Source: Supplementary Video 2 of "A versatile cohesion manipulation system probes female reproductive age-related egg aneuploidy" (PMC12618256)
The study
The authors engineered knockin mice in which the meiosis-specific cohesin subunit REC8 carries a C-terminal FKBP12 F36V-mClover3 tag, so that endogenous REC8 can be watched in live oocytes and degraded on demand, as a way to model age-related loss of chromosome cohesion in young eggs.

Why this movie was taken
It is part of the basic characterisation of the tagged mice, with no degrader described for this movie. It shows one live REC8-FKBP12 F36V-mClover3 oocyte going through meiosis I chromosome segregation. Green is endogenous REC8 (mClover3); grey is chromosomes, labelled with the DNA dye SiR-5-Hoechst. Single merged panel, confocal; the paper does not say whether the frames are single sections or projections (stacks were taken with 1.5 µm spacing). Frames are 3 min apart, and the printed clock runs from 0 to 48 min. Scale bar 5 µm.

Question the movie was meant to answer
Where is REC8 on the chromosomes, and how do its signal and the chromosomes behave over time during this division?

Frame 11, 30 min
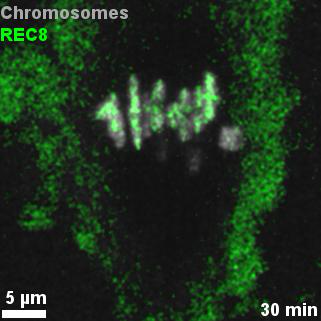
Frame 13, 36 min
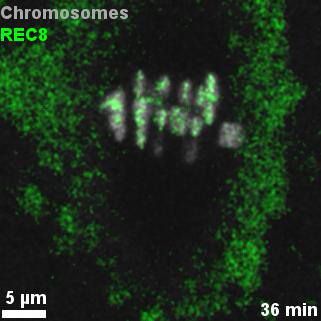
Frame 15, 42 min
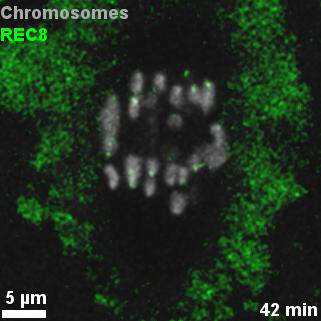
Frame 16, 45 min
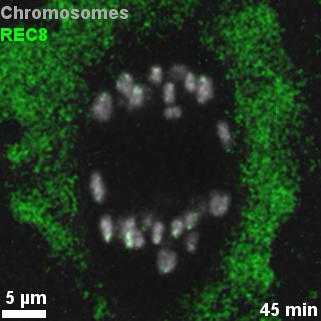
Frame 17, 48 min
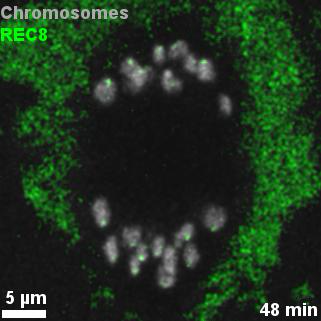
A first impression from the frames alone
About half of chromosomal REC8 is lost while the plate still holds, then homologues part abruptly. Frames: by the earlier measurements, REC8 relative to DNA is roughly a quarter to a third lower at 36 min and about halved at 39 min, with one plate still present. By 42 min about an eighth remains and the main groups are about 9 µm apart. Known: separase cleaves arm REC8 at anaphase I. Inference: bivalents tolerate a large cohesin deficit and then fail together, like a threshold. This bears on how much age-related cohesin loss an egg can survive. The residual pericentromeric pool means that total signal does not equal the arm pool that matters.

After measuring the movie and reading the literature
Chromosome glue starts falling before chromosome pairs part
In one live mouse egg cell, the visible cohesin protein REC8 on the chromosomes dropped by roughly a third to a half in the six minutes before the paired chromosomes came apart, but the movie cannot show that they part at a set cohesin threshold.

What cannot be tested comes first: this is one oocyte and one anaphase, with no separase sensor, no kinetochore marker, no frame between 39 and 42 min, and no second movie of live REC8.

Homologous chromosomes in an egg are held together by arm cohesin, which separase cuts at anaphase I (established knowledge). The first reader claimed that about half of chromosomal REC8 goes while the plate still stands.

The pixels agree. REC8 relative to DNA was flat from 24 to 33 min, then 0.79 at 36 min and 0.47 at 39 min. After registration, 9 of 9 chromosome-sized regions were below their baseline mean at 36 min, and 8 of 9 were below every baseline frame at 39 min. DNA and cytoplasmic green changed far less, so shared dimming, bleaching or simple focus loss does not explain it. The plate halves were 3.15 µm apart at 39 min, against 2.9 before and 7.7 at 42 min.

Some results cut against a clean reading. Black clipping means 0.48-0.67 is left at 39 min, and 0.14-0.43 at 42 min, depending on the assumed offset. Loss is uneven between regions, 0.29 to 0.71 left at 39 min. The plate moved between frames and left cytoplasm fell 11%. A slight widening at 39 min allows that a few homologues were already parting.

The threshold idea is not shown. The loss accelerates under every offset tried, and extrapolated movement puts parting near 40 min (inference), so REC8 at parting is unseen and lower than at 39 min. At 42 min two masses look still joined, yet their REC8 ratios overlap those of separated chromosomes. Gradually rising cleavage with ordinary residual cohesion explains everything; separase as the agent is inferred.

The source paper prints these frames in Fig. 1b, with the dimming ones labelled metaphase, but speaks of removal during anaphase and plots nothing. Its Fig. 2 shows a metaphase I plate with about a fifth of normal REC8 after degrader, so a standing plate with little REC8 is already in the paper. Its Fig. 5 threshold concerns sister chromatids. Elsewhere, cleavage rising just before separation and cohesion at 13-22% cohesin are described for mitosis, and a sensor reports separase active in metaphase I mouse oocytes.

The observation is real in one oocyte and is a live view of an expected process. What remains new is a small measurement, not a mechanism.

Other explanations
1. Focus or section shift (8%). For: section or projection unknown; chromosomes moved about 11 px between frames 12 and 14 and registered correlation is 0.82; left cytoplasm is 11% lower at 39 than at 33 min; the ratio drifted from 0.84 at 0 min to 0.50 at 27 min as more DNA entered the mask. Against: DNA area and brightness hold while green halves.
2. Bleaching or shared display change (2%). Against: flat 24-33 min, then a sudden fall; right cytoplasm unchanged.
3. Black clipping exaggerates the loss (60% as a contributor, not a replacement): even at offset 45 a third is lost by 39 min.
4. A true threshold with cooperative failure (cannot tell; about 15% as a distinct mechanism): a rising cleavage rate predicts the same frames, and the joined/parted comparison came out against it.
5. A few homologues already parting at 39 min (about 25%): half separation creeps 2.91 to 3.15 µm and a faint mid-plane DNA dip appears. If true, 'the plate still holds' is only approximate.

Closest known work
Nearest opened paper: PMC12618256 (the source; text passages and figures): the same frames in Fig. 1b; low REC8 with a standing plate in Fig. 2a,b; a chromatid threshold in Fig. 5. Left as new: only a measured time course of the fall before homologues part, in one oocyte.
PMC13175033 (opened, passages): fission yeast mitosis; cites Shindo 2012 and Yaakov 2012 for cohesin cleavage rising sharply just before sisters separate, and 13% (yeast) or 22% (Drosophila) cohesin sufficing for cohesion; models gradually rising separase. Same logic, different organism and division. The cited papers were not opened.
PMC9656630 (opened, passages): review; an Scc1 biosensor reports separase activation in metaphase of meiosis I in mouse oocytes. Same timing, exogenous sensor.
PMC12436617 (opened, passages): sensor loss used to follow separase activation and anaphase I in mouse oocytes; not endogenous REC8.
PMC8629431, PMC4791431, PMC2994640: search openings only.

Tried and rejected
Whole-movie baseline rejected: early ratios are inflated by less DNA in the mask, so 27-33 min was used. Focus, bleaching and saturation rejected as main causes. My first, unregistered column blocks were replaced by registered regions. A free-offset fit gave 0.43 at 42 min with an offset (44) that disagreed with frames 13-14 (about 18), so fixed offsets with null frames were used. A per-chromosome threshold was sought among objects at 42 min; ratios overlap. Arm versus pericentromere traces were not attempted: no kinetochore marker. Video 4 has no REC8 channel; Video 1 is fixed.

